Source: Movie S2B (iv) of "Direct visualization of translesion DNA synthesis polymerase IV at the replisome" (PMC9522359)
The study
The authors rebuild the E. coli replication machinery from purified proteins in a flow cell and watch single DNA molecules by TIRF microscopy, testing what the translesion polymerase Pol IV does to replication. There are no cells.

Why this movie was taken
It is one of a series of single molecules at different Pol IV doses, here probably 200 nM. Replisomes are assembled on circular, tailed DNA templates tethered to the glass, with Pol IV present and one nucleotide missing. Unbound protein is washed out, then a Start mix without Pol IV supplies all nucleotides, under continuous flow. SYTOX Orange stains double-stranded DNA (white on black); the circular template appears as a bright spot. Single panel, one cropped molecule. The printed clock runs from 0.0 to 354.6, presumably seconds, about 0.9 s per frame. Scale bar 5 µm, equivalent to 17.5 kb of double-stranded DNA.

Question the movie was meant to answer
Does the length of this DNA molecule change over time, and if so how fast and how steadily?

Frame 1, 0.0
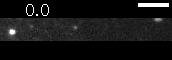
The system is a single E. coli replisome, rebuilt from purified proteins on a circular DNA whose tail is tethered to glass. In this kind of rolling-circle assay, DnaB helicase unwinds the circle while Pol III core, held by the β clamp, extends the leading strand around it. The displaced strand becomes the lagging-strand template, which primase and Pol III convert to duplex through Okazaki fragments. Each turn therefore adds double-stranded tail, which flow stretches and SYTOX Orange stains, so tail length reports the DNA made.

Pol IV also binds the β clamp but is slower and less processive than Pol III. Here it was present, probably at 200 nM, only during assembly with one nucleotide missing. The experiment asks whether that early exposure disturbs synthesis once free protein is gone and all nucleotides arrive: normal elongation, slowing, pausing or no start.

At clock 0.0 the presumed template is a compact, intensely stained spot with no resolvable tail, so it has made little or no extended product. This fits a replisome held before elongation, but a circle with no working replisome would look the same because the proteins are unlabelled. The weaker spots are probably other DNA or bound dye.

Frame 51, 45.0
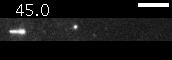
The replisome is active: it is spinning duplex DNA off the circle, so the assembly-stage exposure to Pol IV did not prevent this molecule from starting. The tethered end stays in place while the intense circle moves downstream, trailing a stained tail. A neighbouring spot stays put, so this is not stage drift. The earlier possibility of a circle with no working replisome can be dropped.

Visible growth is slow at first. The circle only broadens and shifts slightly until about 22 s, then pulls clear and advances to 45 s. Its total displacement is about 1.6 µm, or 5–6 kb, with roughly 4–4.5 kb of that in the second half, near 200 bp/s. The slow phase probably reflects Start mix arriving and a tail too short to resolve or stretch fully, though hesitant early synthesis is also possible.

The continuous SYTOX signal along the tail shows that the displaced strand is being made duplex, so lagging-strand synthesis is evidently keeping up.

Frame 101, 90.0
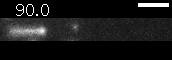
The replisome keeps elongating with no sustained stall. The circle moves steadily away from its fixed tether while the duplex tail lengthens behind it, adding about 8 kb between 45 and 83 s, or roughly 215 bp/s. By 90 s the total displacement is about 17 kb.

The pace is uneven: near 300 bp/s at first, about 150 bp/s around 60–68 s, then a surge of roughly 2.5–3 kb between 84 and 89 s, near 500 bp/s. Focus is lost only at about 90 s, after the surge, so blur does not explain it. Changing leading-strand speed or brief pauses could produce this pattern, as could DNA held slack or coiled near the fork being drawn out by the flow; the proteins are unlabelled, so these cannot be separated.

Pol IV alone is known to be much slower (PMC5643309), so Pol III is probably doing the sustained leading-strand synthesis. Any Pol IV carried over from assembly has not halted this replisome. The tail remains stained throughout, so Okazaki synthesis still accompanies fork advance.

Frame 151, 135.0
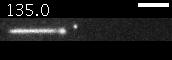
The replisome keeps synthesising, and its advance breaks into steps. The circle moves about 11 kb farther from its fixed tether, averaging roughly 250 bp/s, for a total displacement near 28 kb. It gains only about 3.5 kb up to 112 s (around 160 bp/s), then nearly 8 kb by 135 s (around 340 bp/s). That second part consists of a rise of about 3 kb between 113 and 117 s, a lull, about 2 kb more by 124 s, a halt of roughly 6 s at 125–131 s, and a renewed advance. The neighbouring spot stays put, so stage drift does not explain this.

The halts could be brief pauses of Pol III. Pauses of about 7 s occur in other E. coli rolling-circle assays without Pol IV (PMC13276069), so leftover Pol IV need not be involved. Changes in DNA stretching could also contribute, and unlabelled proteins cannot separate these. The length gained in the surge before 90 s is not lost when focus returns, so it was real extension of the DNA.

The tail stays stained as it lengthens, so Okazaki synthesis continues. Slightly dimmer DNA just behind the circle at 135 s may be unfilled lagging strand, but such shallow dips come and go.

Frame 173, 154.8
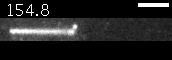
The replisome keeps adding DNA, but in steps rather than at one steady pace. The circle moves about 5 kb farther from its tether, averaging roughly 250 bp/s, for a total displacement near 33 kb. It gains about 3.4 kb by 143 s (around 400 bp/s), stays essentially in place until about 152 s, then advances 1–1.5 kb. The stained DNA and background brighten together at 153 s, from a change in illumination, so that rise in signal is not extra DNA.

The halt of 9–10 s exceeds the frame-to-frame jitter, and at the earlier rate more than 3 kb should have appeared, so a brief pause in leading-strand synthesis is plausible. Polymerase exchange on the β clamp, possibly involving residual Pol IV, is one speculative cause; slackening of the tail under flow could also hide growth.

The DNA just behind the circle stays only slightly dimmer than the rest of the tail, so no sizeable unfilled lagging strand is evident. The circle now lies beside the stationary neighbour; their merged signal need not mean contact.

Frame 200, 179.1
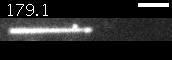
The replisome is still elongating and picks up speed, so the halt before 154.8 s did not end synthesis. The circle advances about 9–10 kb, for a total displacement near 42–43 kb. Because brighter illumination and the adjacent spot make the starting position uncertain, 158–179 s is safer: nearly 8 kb, or roughly 370 bp/s.

Progress remains uneven: roughly 100–130 bp/s to 163 s, 300–400 bp/s to 171 s, a jump of about 2.5 kb by 174.6 s, then about 400 bp/s. The jump may be a genuine burst by Pol III, but release of slack, a lagging-strand loop or a brief surface contact could also cause it.

The circle passes the neighbouring spot, which stays behind, so the two are not stably joined. The tail is continuously stained as it grows, indicating ongoing Okazaki synthesis. A dimmer stretch just behind the circle at 174.6 and 179.1 s, deepening to about two-thirds of the tail's signal, might be recently displaced strand not yet fully filled, though stretching could also thin the signal.

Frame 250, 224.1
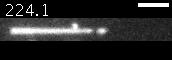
The replisome nearly stops for about 25 s, then its circle moves on in two abrupt steps with a lull between them. The circle gains only about 1 kb between 179 and 204 s. It then leaps about 3–4 kb between consecutive frames, at 204.3–205.2 s, holds for about 10 s, advances another 3.5 kb between 216 and 220.5 s, and slows again. Total displacement reaches about 51 kb. The stall is peculiar to this molecule: another replisome in the same field adds about 6 kb meanwhile, so the flow had not failed.

A leap of over 3 kb in 0.9 s is far too fast for synthesis. DNA already made or unwound must have been released at once, perhaps from a coil, a lagging-strand loop or a transient surface contact. Some synthesis may therefore have continued unseen during the near-stop. A Pol III stall or polymerase exchange is still possible, but residual Pol IV is only a guess.

The same leap opens a dark gap just behind the circle, with about a third of the tail's signal. The circle still advances in line with the tail, so the DNA is evidently intact. The gap is probably single-stranded lagging-strand template, which SYTOX stains poorly. During the second step the stained tail extends into that region while the gap moves ahead with the circle, as expected if Okazaki synthesis fills older template behind an advancing fork, or if stored duplex is paid out.

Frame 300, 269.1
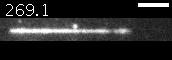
The circle's advance slows again, recovers, stops once more and ends with another sudden leap. It gains only about 2 kb between 224 and 247 s, then about 6 kb by 258 s (over 500 bp/s). It stays in place from 258 to 267 s, then leaps more than 3 kb between consecutive frames, to a total displacement near 63 kb. The whole interval averages about 270 bp/s, close to the earlier pace.

The dark gap persists to 247 s. During the advance that follows, the stained tail end moves forward about as far as the circle, and the gap becomes partly stained, at about half the tail's signal. One explanation is that DnaB and Pol III never fully stopped: at low stretching force, single-stranded lagging template coils up, hiding new length until Okazaki synthesis makes it duplex. A true pause followed by release of slack or a surface contact would look similar, and focus changes around 250 s. The leap near 268 s is far too fast for synthesis, so stored DNA must have been let out; the halt before it may overstate any polymerase pause.

At 269 s the circle's signal is drawn out along the tail, perhaps from partly filled DNA or movement. The fork has continued past each halt, with no lasting inhibition by Pol IV so far.

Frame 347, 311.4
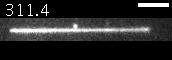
The replisome is still elongating, again by a slow spell followed by a rush. The circle advances about 3 kb by 276 s, gains only about 2 kb more by 300 s, then covers about 6 kb by 311.4 s. Its total displacement is now about 74–75 kb, and the interval averages roughly 270 bp/s, much as before.

A backward slip of about 1 kb at 289.8 s lasts only a frame or two, within the normal wavering of a long tethered molecule, so it does not indicate lost product. The region that was a dark gap stays dimmer than the tail, at about half its signal until 290 s. It narrows as it brightens, but a narrow dark break is still visible at 299.7 and 303.3 s; only by about 310 s is the tail nearly even. Okazaki synthesis therefore probably fills it slowly, over tens of seconds.

Meanwhile DNA near the circle forms a long, intense patch. During the rush, at nearly 600 bp/s, that patch gives way to a thinner, continuous tail and a smaller circle spot. Coiled DNA accumulated near the fork was probably pulled out, so Pol III may not have sped up this much; a genuine burst remains possible, and defocus at 304.2 s weakens the intensity comparison.

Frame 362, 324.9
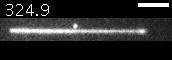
The replisome adds no visible length over these 13.5 s, and displacement holds near 74 kb. At its usual pace it should have gained 3–3.5 kb. The circle lies about 2 kb closer to its tether at 324.9 s than at 311.4 s, but 311.4 s was a momentary extension. From 312 s the end wavers by about 1 kb around a constant position, with another brief extension at 321 s, while the neighbouring spot stays put.

Such wavering is expected of a long DNA held at one end in flow, so it need not mean loss or gain of duplex. The tail stays continuous and attached. Most of the rush before 311 s is retained, so that length was real DNA and not just passing stretch.

The circle's spot remains compact and somewhat more intense than the tail. Pol III could be paused, or still working with its product hidden in coiled DNA at the fork; one stall cannot be pinned on residual Pol IV. The tail is thinner and dimmer just behind the circle, but no clear dark gap reopens.

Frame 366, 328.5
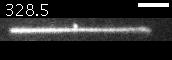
The DNA makes no lasting advance here: its leading end stretches out by about 3 kb in 3.6 s, to roughly 76 kb, without evidence of matching synthesis. Nearly all of this comes after 325.8 s, while the tether and neighbouring spot stay put. The apparent rate, about 800 bp/s, is well above this replisome's usual 200–400 bp/s. Similar brief extensions at 311.4 and 321 s gave way at once to the same resting length near 74 kb. Recovered slack or changing tension in flow is therefore more likely than a burst by Pol III, though a small contribution from synthesis cannot be excluded.

The circle's compact, intense spot weakens and spreads along the end of the tail, as expected if DNA gathered at the fork is being drawn out, though slight defocus or sideways motion at 328.5 s could contribute.

The end is within about 1 kb of where it stood at 311.4 s, so 17 s have brought little clear net gain. The tail stays continuous with no dark gap, so there is no sign of extensive unfilled lagging strand.

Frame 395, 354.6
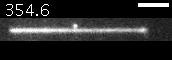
The replisome stays on a plateau, with no net DNA added by the end of the movie. The extension at 328.5 s is gone within a frame or two, and the leading end then wavers by about 1 kb around 74 kb without a trend, finishing about 2 kb short of that momentary peak. The preceding extension was therefore transient stretching.

No clear growth has occurred since 311.4 s. At about 250 bp/s, these 43 s should have yielded roughly 10 kb. Earlier stalls ended in a rush, but this longer one does not. The circle's spot stays modest and the tail remains continuous, giving little sign of large hidden product or an unfilled gap. Synthesis has thus probably paused or ended, perhaps through loss of Pol III or DnaB, or light-induced template damage. Pol IV need not be the cause: the study's example molecule without Pol IV also stops, at about 59 kb. The wavering end argues against firm surface sticking.

Overall, this molecule gained about 74 kb unevenly, at an average near 240 bp/s up to 311 s, or about 255 bp/s once growth began. Early Pol IV exposure did not prevent long synthesis; whether it caused the pauses cannot be told.

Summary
A purified E. coli replisome copies a circular template. DnaB unwinds the circle, Pol III extends the leading strand, and the displaced strand is made duplex by Okazaki synthesis, adding to a tethered tail. These roles are known from other work, because only duplex DNA is stained here.

At 0.0 s the template was a compact spot with no visible tail. From about 22 s it pulled away from its tether, trailing stained product about 28 kb long by 135 s and roughly 51 kb by 224 s. Growth was stepwise, with halts or near-stops at 143–152, 179–204, 206–216, 224–247, 258–267 and 276–300 s, each followed by rapid advance. Two advances, near 205 and 268 s, were leaps of more than 3 kb between consecutive frames. The first opened a dark gap behind the circle, which became partly stained after about 250 s and nearly even only by 310 s, as expected if lagging-strand synthesis had fallen behind. The molecule reached about 74 kb at 311 s. Its leading end then wavered by about 1 kb without net gain until 354.6 s, so synthesis had probably paused or ended.

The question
The movie answers this clearly for overall length and partly for speed and steadiness. The DNA lengthens from no visible tail (0.0 s) to about 28 kb (135.0 s), 51 kb (224.1 s) and 74 kb (311.4 s), averaging roughly 240 bp/s including the initial lag and pauses, or 255 bp/s from 22 s. Growth is unsteady: stretches of 300–500 bp/s alternate with near-stops, and 311.4–354.6 s shows no net gain. Short-term rates are uncertain because single-stranded DNA, slack and focus alter apparent length. This molecule matches the one marked in the study's 200 nM Pol IV field, so early exposure at that dose did not prevent long synthesis here. The study's example molecule without Pol IV grew faster, about 370 bp/s between roughly 47 and 202 s, but it too advanced unevenly and then stopped, at about 59 kb. One molecule of each cannot show whether Pol IV slowed this replisome or caused its pauses.

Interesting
1. A dark gap, with about a third of the tail's signal, separates circle from tail at 205–247 s, then stays half-stained until about 300 s. Lagging-strand synthesis probably fell temporarily behind the fork (moderately sure). Gaps also appear in the molecule without Pol IV, so Pol IV is not required. Fluorescent SSB should fill the gap and leave as it closes; changing primase concentration should alter gap size.

2. Stalls end in rushes, and the leaps of over 3 kb in 0.9 s are far too fast for a polymerase. Coiled single-stranded template, lagging-strand loops or a transient surface contact may store DNA and then release it, so some stalls may not be polymerase pauses (fairly sure for the leaps, less for the other stalls). Another molecule in the same field kept growing through the 179–204 s stall, so a flow failure does not explain it. Varying flow force would test storage, and labelled Pol III and Pol IV would reveal any exchange.

3. The tail is brighter near the tether than toward the circle at 224.1–354.6 s. The field's background falls by about a third over the same distance, so uneven illumination probably explains most of it (moderately sure). Small gaps in newer product could add to it. Fully duplex DNA of similar length, imaged in the same position and flow, would show what remains, as would labelled SSB.

